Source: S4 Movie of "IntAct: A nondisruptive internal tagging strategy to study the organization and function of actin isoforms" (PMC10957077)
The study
The authors insert small epitope tags inside the actin protein, between residues T229 and A230, and test how the tagged actin behaves in human cells and yeast.

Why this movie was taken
It is one of three live-cell movies of actin at lamellipodia, made to compare tagged with untagged cells. Here, human HT1080 fibrosarcoma cells carry a homozygous CRISPR/Cas9 knock-in of the ALFA tag in β-actin and are transfected with ALFA-Nb-GFP, a GFP-fused nanobody that binds the tag. The greyscale signal is this GFP, used to report tagged β-actin. The companion movies show parental cells and ALFA-β-actin cells, both with Lifeact-GFP. Single panel, Airyscan super-resolution (Zeiss LSM880, 63× objective), one image every 5 s, 100 frames; the printed clock runs from 5 to 500 s. Playback 15 frames per second. Scale bar 4 µm (apparently the white bar at top right; the bar under the clock appears to be a progress bar).

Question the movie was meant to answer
How does the labelled actin at the lamellipodia move over time, if at all, and in which direction and how fast?

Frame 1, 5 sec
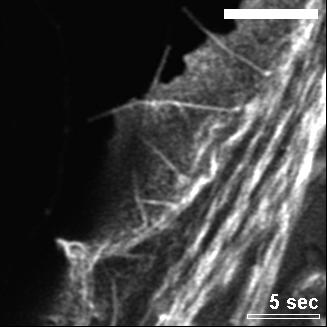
This HT1080 cell builds its spreading edge from β-actin, arranged here in three connected networks. A thin lamellipodium carries a fine mesh, which in other cells is Arp2/3-branched and grows with its barbed ends against the membrane. Straight bundles, filopodia where they pass the edge and microspike-like where they stay embedded, cross that sheet. Behind it, thick, roughly parallel bundles, probably contractile stress fibres and arcs, fill the lamella. In other cells, polymerisation pushing on the membrane and myosin II pulling from behind drive the mesh rearward, while cofilin-assisted disassembly recycles monomers. Net protrusion is assembly minus this retrograde flow.

Both β-actin alleles carry ALFA, so the nanobody can report the β-actin pool without an overexpressed copy, although γ-actin stays unlabelled and unbound nanobody may add haze. The movie asks whether tagged actin moves through these networks, which way and how fast.

At 5 s the tagged actin already occupies all three: a dim, mottled sheet, slender spikes whose inner ends reach toward the lamella, some with a bright foot, and much brighter bundles behind. Wavy bundles at the sheet's base may be arcs condensing from lamellipodial filaments. The sheet fades toward part of its margin, perhaps where it thins or lifts out of focus. One frame cannot show flow.

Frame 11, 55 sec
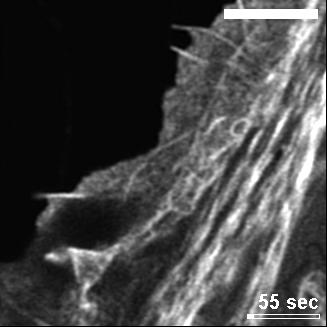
Tagged β-actin moves rearward through the lamellipodium while new mesh is added in front. A spike that first projected beyond the edge folds onto the margin by 15 s. The sheet then overtakes it, and it drifts toward the lamella at about 3 µm/min, close to the 2.8 µm/min of the upper mesh around it. The adjacent edge barely moves, so assembly there probably about balances the flow, while farther up the sheet protrudes by about 0.5 µm.

The middle sheet behaves differently: its long filopodium bends onto the margin and becomes a lobe's rim by 20 s, and the lobe sweeps sideways, vacating part of its former area. Its blurred margin sharpens, which supports the idea that it had lifted and was partly settling; by 55 s it has a new filopodium and a dark hollow behind it.

Embedded spikes shorten or vanish at the sheet's base, where wavy bundles become loops and a ring about 0.7 µm wide. Flow is probably buckling bundles against the slower lamella, though the ring could be a macropinocytic cup. The deeper stress fibres scarcely shift, so the rapid transport is confined to the lamellipodium and its base.

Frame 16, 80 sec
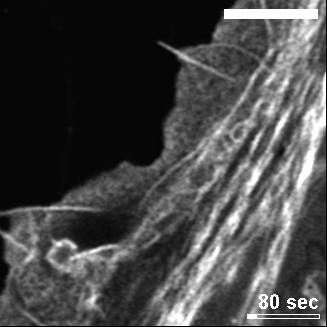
The cell keeps assembling actin at its front while flow carries older filaments back. Much of the upper margin stays almost still while embedded bundles behind it move rearward by about 1 µm in 25 s, roughly 2 to 3 µm/min by eye, so assembly there nearly matches flow. The upper filopodium roughly doubles in length, its tip advancing and its root sinking inward, as expected if filaments grow at the tip faster than they are drawn back. Its neighbour folds onto the margin by 70 s and bends into an arc.

At the sheet's base, oblique bundles line up into a nearly continuous strand parallel to the stress fibres, consistent with arcs forming from lamellipodial bundles. The small ring beside them hardly moves, so it probably sits in the slower lamella.

Lower down, a blurred lobe sharpens by 65 s and meets its neighbour, narrowing the dark hollow. Beside it, a bright streak curls into a ring about 1.2 µm wide by 75 s, probably a ruffle closing into a cup, though uptake is not shown.

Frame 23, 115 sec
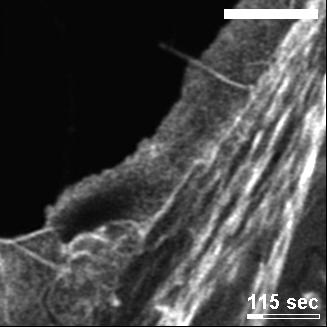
The lamellipodium now fills in its concavities while flow carries tagged β-actin into the lamella. Assembly outpaces flow in the notch between the lobes, where the sheet advances by about 0.8 µm and smooths the margin. Around the upper filopodium, however, the margin slips back by 0.3–0.5 µm. That filopodium's tip barely moves while its root sinks about 0.8 µm (roughly 1.3 µm/min by eye) and kinks against the lamella, so growth at the tip probably about offsets rearward drift. Flow also draws in the filopodial bundle that rims the lower lobe: it moves about 1.2 µm inward, near 2 µm/min, and the edge there retreats with it.

The strand at the sheet's base moves toward the stress fibres at only about 0.5 µm/min and partly merges with the lamella, which supports arc formation and a slower flow there. The small rings beside it fade.

The larger ring did not close as I suggested: it opens by 95 s, and by 105 s arcs push into the hollow before flattening, so a circular ruffle fits better than a sealed cup. The neighbouring lobe's margin gains a dense rim but advances only about 0.2 µm, while its rear darkens, probably through lifting or mesh thinning.

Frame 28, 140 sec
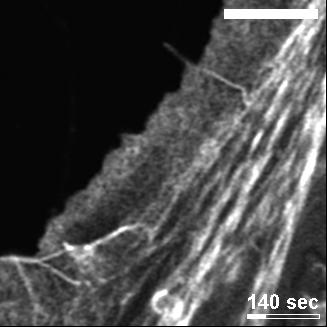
Assembly now outruns rearward flow in the middle of the edge, while the older actin behind it is reorganised. The sheet advances about 0.5–0.7 µm there and nearly holds its place around the upper filopodium, even though the mesh behind flows inward at about 2.5 µm/min. Over the lower lobe the margin falls back 0.3–0.6 µm as its tip spreads sideways, so the edge straightens. Actin signal refills the lobe's dark rear, probably because the sheet settles back into focus, regains mesh, or both.

The circular ruffle collapses: its arcs flatten into one dense strand by 130–140 s. A branched spike beside it travels inward, its junction moving about 1.3 µm (roughly 3 µm/min by eye), and two bright foci form where its inner end meets the strand. Flow is probably compacting these bundles together.

The upper filopodium retracts slightly at its tip while its root bends sharply against the lamella, consistent with flow pressing it into slower actin. The basal strand partly disperses into the lamella, so it has not become a stable arc. Near the stress fibres, a bright fork curls into a ring about 1 µm wide; buckling or a small ruffle could explain it.

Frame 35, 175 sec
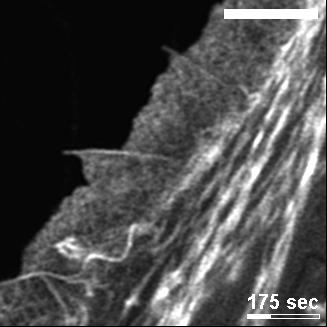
Protrusion dominates now: assembly outruns rearward flow along most of the edge, which advances about 0.5–0.9 µm in its upper half and 0.1–0.4 µm lower down, against mesh flowing inward at 2.3–2.9 µm/min. In the middle, a filopodium grows from a small bump, its tip extending about 4 µm/min by eye, while its shaft reaches back almost to the lamella. Sheet fills in along its lower flank, so the bundle may guide or support protrusion there. The upper filopodium's tip stays put while the sheet overtakes it and its shaft dims, probably through filament loss or a focus change.

The dense strand buckles into a step by 165 s, and its junction with the lower spike slides inward at roughly 3 µm/min, by transport or unzipping. The foci, however, become a crumpled cluster whose bright centre shifts only about 0.2 µm, much less than the mesh, so it may be a dorsal ruffle outside the flowing mesh.

The ring near the stress fibres collapses. Tagged actin again condenses into a broad band at the sheet's base, so arc formation there may be intermittent rather than abandoned.

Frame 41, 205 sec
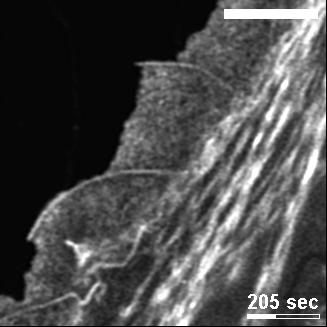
Filopodial bundles are being converted into margin bundles: they grow while tilting sideways along the edge. The middle filopodium bends as its tip sweeps about 4 µm along the margin, accelerating after 190 s, and by 205 s it forms an arc around the lobe. Its visible length nearly doubles while its inner end moves into the lamella at about 2 µm/min by eye. On the flank it leaves, the margin falls back by up to 1.4 µm in 30 s, as fast as the mesh flows, so assembly there has probably almost stopped and flow carries edge and bundle back together. Tip growth on an oblique shaft completes the tilt; membrane tension or filament recruitment may contribute. Sheet fills the arc, supporting the idea that the bundle guides or supports its edge.

The upper filopodium tilts the same way as sheet protrudes about 0.8 µm along its lower side, while its bent root fades into the lamella. The lowest spike drifts inward at roughly 2 µm/min and its end folds into a loop, consistent with flow-driven buckling.

The crumpled cluster compacts and now drifts rearward about 0.7 µm, near 1.3 µm/min or about half the mesh speed, then grows a point; being carried weakens the dorsal-ruffle reading. The basal band thins and breaks up, again without forming a stable arc.

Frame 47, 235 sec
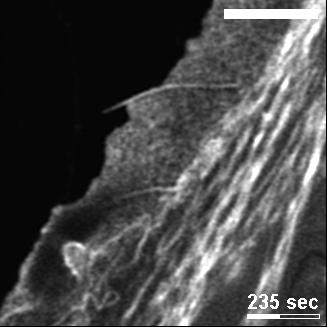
The lobe's sheet reorganises as a lateral ruffle-like wave while rearward flow continues behind it. Its bright rim runs about 2.5 µm along the edge by 215 s, far faster than the flow, then breaks and blurs before a thin, beaded margin returns by 235 s. Tagged β-actin meanwhile empties from a widening hollow behind the rim, probably through lifting, mesh loss or both. The arc bundle's inner part drifts toward the lamella at roughly 1.5 µm/min by eye as its outer part separates from the margin and fades. The edge persists without it, so the bundle is not needed to hold the lobe's shape, weakening my earlier suggestion.

The upper filopodium swings about 2.5 µm sideways, lengthens and again projects beyond the edge; its hooked root straightens or disappears, perhaps through release or disassembly. The sheet retreats by nearly 1 µm on the side it leaves, again as if flow there outran a slowed assembly, while the margin farther along protrudes about 0.3–0.4 µm.

The crumpled cluster's point unfolds into a loop that hardly drifts, although mesh close to it still moves inward at 1 µm/min or more, so a dorsal ruffle and folded basal bundles both remain possible. The stepped strand frays.

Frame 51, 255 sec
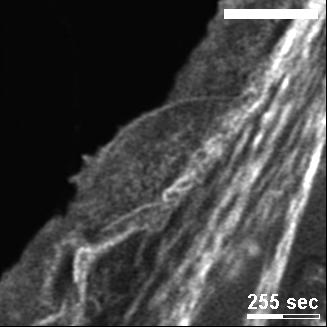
The cell again turns a filopodium into a margin bundle. The upper filopodium's tip sweeps about 1.2 µm along the edge by 245 s, then merges with it as sheet fills the notch. On the flank it leaves, the margin and shaft fall back together by up to 1 µm in 20 s, near 3 µm/min, the speed of the mesh. Assembly there has probably almost stopped, so rearward flow folds the oblique bundle onto the edge. Two small spikes appear beyond the arc's end by 255 s.

The lobe rebuilds its lamellipodium. The thin rim broadens in both directions: its outer margin advances by up to 0.9 µm in places while its inner boundary moves into the hollow at flow-like speed. New mesh flowing back would explain this, favouring earlier mesh loss, though settling of a lifted sheet could contribute. A strand condenses along that boundary by 255 s.

The inner arc bundle shortens and curls into a loop against the lamella, consistent with buckling. The crumpled cluster flattens into an angular strand continuous with the lamella and drifts slowly inward, so I now favour folded lamellar-front bundles over a dorsal ruffle.

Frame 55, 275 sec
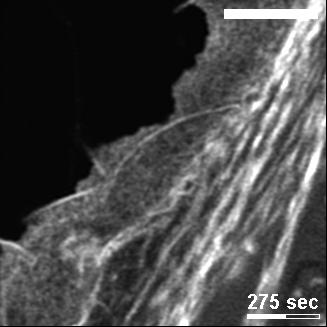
The cell now shows one bundle growing outward while its neighbour is carried rearward. The lower new spike becomes a filopodium and probably elongates mainly at its tip, which advances obliquely along the edge by about 2.3 µm in 20 s (near 7 µm/min by eye). Sheet fills in along its lower flank and the lobe below advances 0.6–0.8 µm, again suggesting that bundles guide or support protrusion.

The former margin arc drifts inward, and fresh mesh fills the space outside it. Its middle moves about 1 µm (near 3 µm/min), while its end by the lamella moves far less, as expected if flow slows there. The margin outside slips back 0.5–0.8 µm, so assembly replaces only part of what flow removes and the upper edge becomes concave.

The lobe's hollow disappears by 265 s, consistent with incoming mesh, although settling could help. The angular strand loosens into a diffuse patch, while two parallel strands merge and smooth along the lamellar front, probably compacted by flow. The loop persists as a small ring, and the stress fibres barely move.

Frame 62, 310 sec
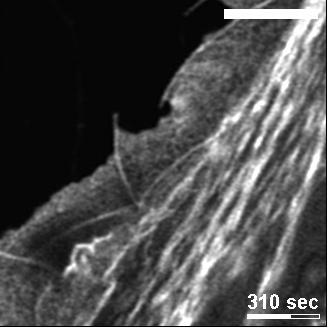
The cell uses filopodia to rebuild its edge, while flow feeds their bundles back to the lamella. A filopodium entering from the top sweeps about 4 µm along the concave margin (near 7 µm/min by eye) and becomes its rim. Sheet fills in behind it, leaving only a small gap near its tip, which again suits guided or supported protrusion.

The lower filopodium touches the lowest spike by 280 s. Fresh sheet then overtakes it, and it fades inward as an embedded bundle, probably through disassembly or defocus. The former margin arc moves rearward at about 3 µm/min and merges at its upper end with the lamellar front, the clearest support yet for arc formation. The spike beside it comes into focus and swings sideways at its tip, while its root moves inward at a similar speed.

The diffuse patch re-forms a bright, crumpled loop that barely drifts beside this flow, so I now return to a dorsal ruffle over folded lamellar bundles. The hollow around it probably reflects lifting or mesh loss.

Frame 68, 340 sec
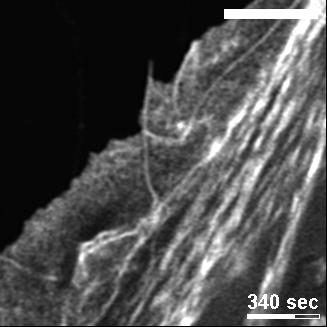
The cell reopens its front: dense actin left at the margin is carried rearward as new lamellipodium assembles outside it. The gap closes by 315 s beside a bright streak, and by 320 s an arc condenses along the concave edge. The sheet then pushes out by about 2 µm while this arc moves inward at roughly 2 µm/min by eye. The former rim filopodium, now embedded, drifts inward at nearly 3 µm/min. Opposite motions of margin and bundles show assembly outrunning flow here.

The tall spike's tip advances much faster than its root sinks and the bundle lengthens by about 2 µm, consistent with tip growth. A new filopodium appears by 330 s and sweeps along the edge at about 10 µm/min as sheet fills one flank, too fast for flow alone; the protruding sheet may push it.

The older arc merges with the lamellar front. A faint embedded bundle reaches the crumpled loop, which unfolds into paired strands joined to the lamella, shifting me back toward folded lamellar-front bundles over a dorsal ruffle.

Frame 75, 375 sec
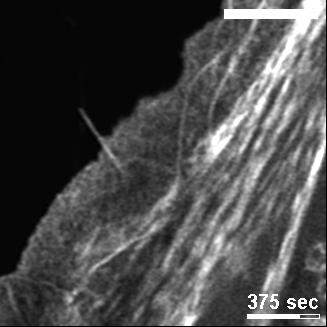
The cell pairs tip growth with rearward flow most clearly in a new filopodium, which emerges beside the lobe around 345–350 s. Its tip advances about 3.5 µm/min by eye while its embedded root sinks inward at about 3 µm/min, the speed of the surrounding mesh. It stays straight, so filament assembly at its tip probably runs near the sum, 6–7 µm/min.

The tall spike's tip bends onto the margin by 350 s, and sheet first fills both flanks. The lower flank goes on to protrude about 1.4 µm, but farther up the edge then falls back by as much as 1 µm. The embedded bundle and the older arc drift inward at roughly 2.5 µm/min. The former rim filopodium merges with the lamella, while the hooked strand and its focus approach a front that brightens and thickens, supporting arc formation by compaction.

The paired strands collapse into one line along the lamella as mesh fills the hollow, further favouring folded lamellar-front bundles over a dorsal ruffle. Lower down, the lobe's edge retreats about 0.4–0.5 µm and its scallops smooth out, so protrusion remains local.

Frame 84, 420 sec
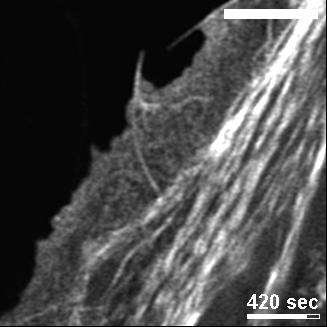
The filopodium beside the lobe keeps growing while flow draws its root into the lamella. Its visible length nearly doubles to about 6 µm; the tip sweeps along the edge at nearly 5 µm/min by eye as the root sinks inward at roughly 2.5 µm/min until it meets the lamellar front. The shaft bends, as expected if flow carries only its embedded part.

Sheet fills the filopodium's upper flank by 405 s, leaving a dense concave rim. New mesh then forms outside this rim, which becomes an embedded strand drifting inward at about 1.6 µm/min, so margin arcs can arise without folding a whole filopodium. Farther up, the edge retreats about 0.5 µm as another filopodium sweeps across the gap.

The two embedded bundles seen earlier merge with the lamella. Lower down, the diffuse patch sharpens into foci, then joins a thick band along the lamellar front, while the older hooked strand moves deeper at about 1.5 µm/min. Both changes support arc formation by compaction. The lobe retreats 0.4–0.8 µm below, and the stress fibres scarcely move.

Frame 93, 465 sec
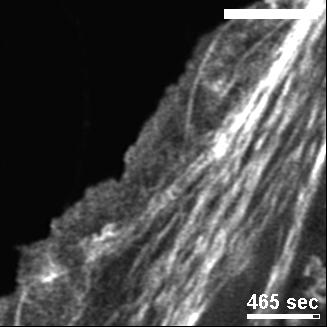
The cell bridges a concavity in its edge, then carries the bridging bundles rearward beneath new mesh. Two facing filopodia flank the gap; sheet engulfs the upper one by 435 s, leaving it as an embedded streak, and fills most of the notch by 445–450 s. The longer filopodium becomes the margin, then lies about 1 µm inside it by 465 s. From 445 s its shaft drifts toward the lamella at nearly 3 µm/min by eye, close to the mesh around it, while its lower end fades, probably through disassembly or incorporation.

The embedded margin strand also moves inward at nearly 2 µm/min and is lost at the lamellar front by 465 s. That front gains bright, crumpled foci, consistent with compaction, while the stress fibres barely move.

The middle margin retreats about 1 µm, so flow or local withdrawal exceeds assembly there. Lower down, a notch opens by 445 s, then a bright-rimmed lobe closes it by 455 s. Dense actin gathers beside the junction, perhaps a ruffle or colliding networks.

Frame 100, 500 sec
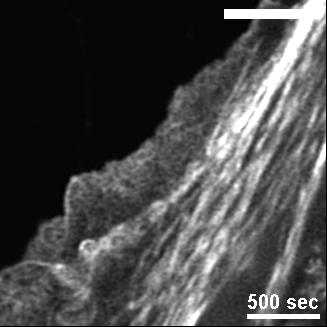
Rearward flow delivers the embedded margin bundle to the lamella, while sheet growth and withdrawal alternate along the edge. The bundle drifts inward at about 3 µm/min by eye, fading as it reaches the lamellar front, consistent with incorporation or disassembly. The edge outside it retreats by over 1 µm and a hollow opens near the stress fibres, so withdrawal exceeds assembly there.

Lower down, the lobe fills its notch and protrudes about 0.8 µm; a small spike becomes a bundle lining its flank by 500 s. A filopodium emerges from the dense actin patch by 470 s, and sheet makes it a rim by 485 s. I therefore read that patch as probably partly the bundle's root, not just a ruffle or collision.

A spur from the crumpled front curls into a 0.7 µm ring by 495 s: buckling or a small cup.

The fine mesh itself still flows, at about 2.7 µm/min in the upper and middle sheet and about half that lower down. Tagged β-actin therefore moves with the whole network and not only with its bundles, and slows at the lamella.

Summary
This HT1080 cell maintains its front as a treadmill: actin assembles near the membrane, older filaments move rearward, and bundles join a slower lamella. Arp2/3 nucleation, myosin II pulling and cofilin-assisted recycling are known from other cells, not shown here.

Mesh and embedded bundles moved inward throughout while the edge fluctuated, usually at about 1 µm/min. Assembly outran flow along much of the edge at 140–175 s and beside the concavity at 310–340 s. The middle retreated by 465 s, and further retreat by 500 s left a narrow sheet higher up, while the lower lobe protruded.

Filopodia repeatedly tilted along the margin (175–255 s, 280–310 s, 400–465 s). At 175–255 s the flank they left fell back at about mesh speed, so local loss of assembly probably lets flow fold them. Sheet filled their other flank or formed outside them, then the embedded bundles drifted back to the lamellar front. Some merged, consistent with arc formation; others faded, probably through disassembly or defocus. Bundles at the sheet's base buckled, curled and compacted. Stress fibres scarcely moved. The upper lamellar-front bundle thickened and brightened by about a third, though deeper fibres also brightened.

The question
Tagged β-actin moves rearward, from the edge toward the lamella. Pattern tracking of the mesh between bundles gives about 2.5–2.9 µm/min from 0.5 to 2.5 µm behind the edge, where the sheet is that wide. Over all areas, speed falls to about 0.3 µm/min at 3–4 µm and to nearly zero deeper. Flow was slower in the lower sheet, often 1.5–2.5 µm/min. Bundles agree: the margin arc at 255–310 s, the embedded bundle at 315–340 s, the filopodium with opposed tip and root at 345–375 s, and the bridging bundle at 445–500 s. This two-zone pattern and speed lie within the range reported for other cells, 0.5–7 µm/min in lamellipodia and slower in the lamella (PMC2535565).

The same tracking gives about 2.6 µm/min at the edge of the parental Lifeact cell, and 1.4–1.8 µm/min in the steadier part of the ALFA-β-actin Lifeact cell, whose remainder ruffles and moves more slowly. Tagged actin can therefore flow at the parental speed, but two tagged cells differ. One cell per condition, with different reporters, cannot show whether tag or nanobody alters flow.

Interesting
1. Filopodia become margin bundles, then embedded arcs (175–310 s, 400–500 s). In B16F1 melanoma cells, lateral filopodia become arcs when myosin II joins their bases, and may fade in the transition zone when it does not (PMC2910478); the same difference could separate merging from fading bundles here. The conversion to margin bundles is clear; contribution to arcs is moderately certain. Photoactivating actin in filopodia and imaging myosin II would test it.

2. Loops and rings recur at the lamellar front (55, 75–115, 225–255, 285–330 and 495 s), several beside a dark hollow in the sheet. Some stay almost still beside mesh flowing past, while the crumpled cluster drifted at half mesh speed at 175–205 s. Fast flow meeting slower actin may buckle bundles, but small cups or dorsal ruffles could look alike. I have low to moderate confidence in buckling. Z-stacks with a membrane marker and dextran uptake would separate these, while myosin inhibition would test the role of flow.

3. Sheet often fills a filopodium's flank (175, 275 and 435–450 s), yet the lobe kept its edge after losing its bundle at 235 s. Bundles may guide protrusion without being needed to maintain it. The association is clear, causation uncertain. Laser-cutting filopodia before filling, with control cuts beside them, would test this.

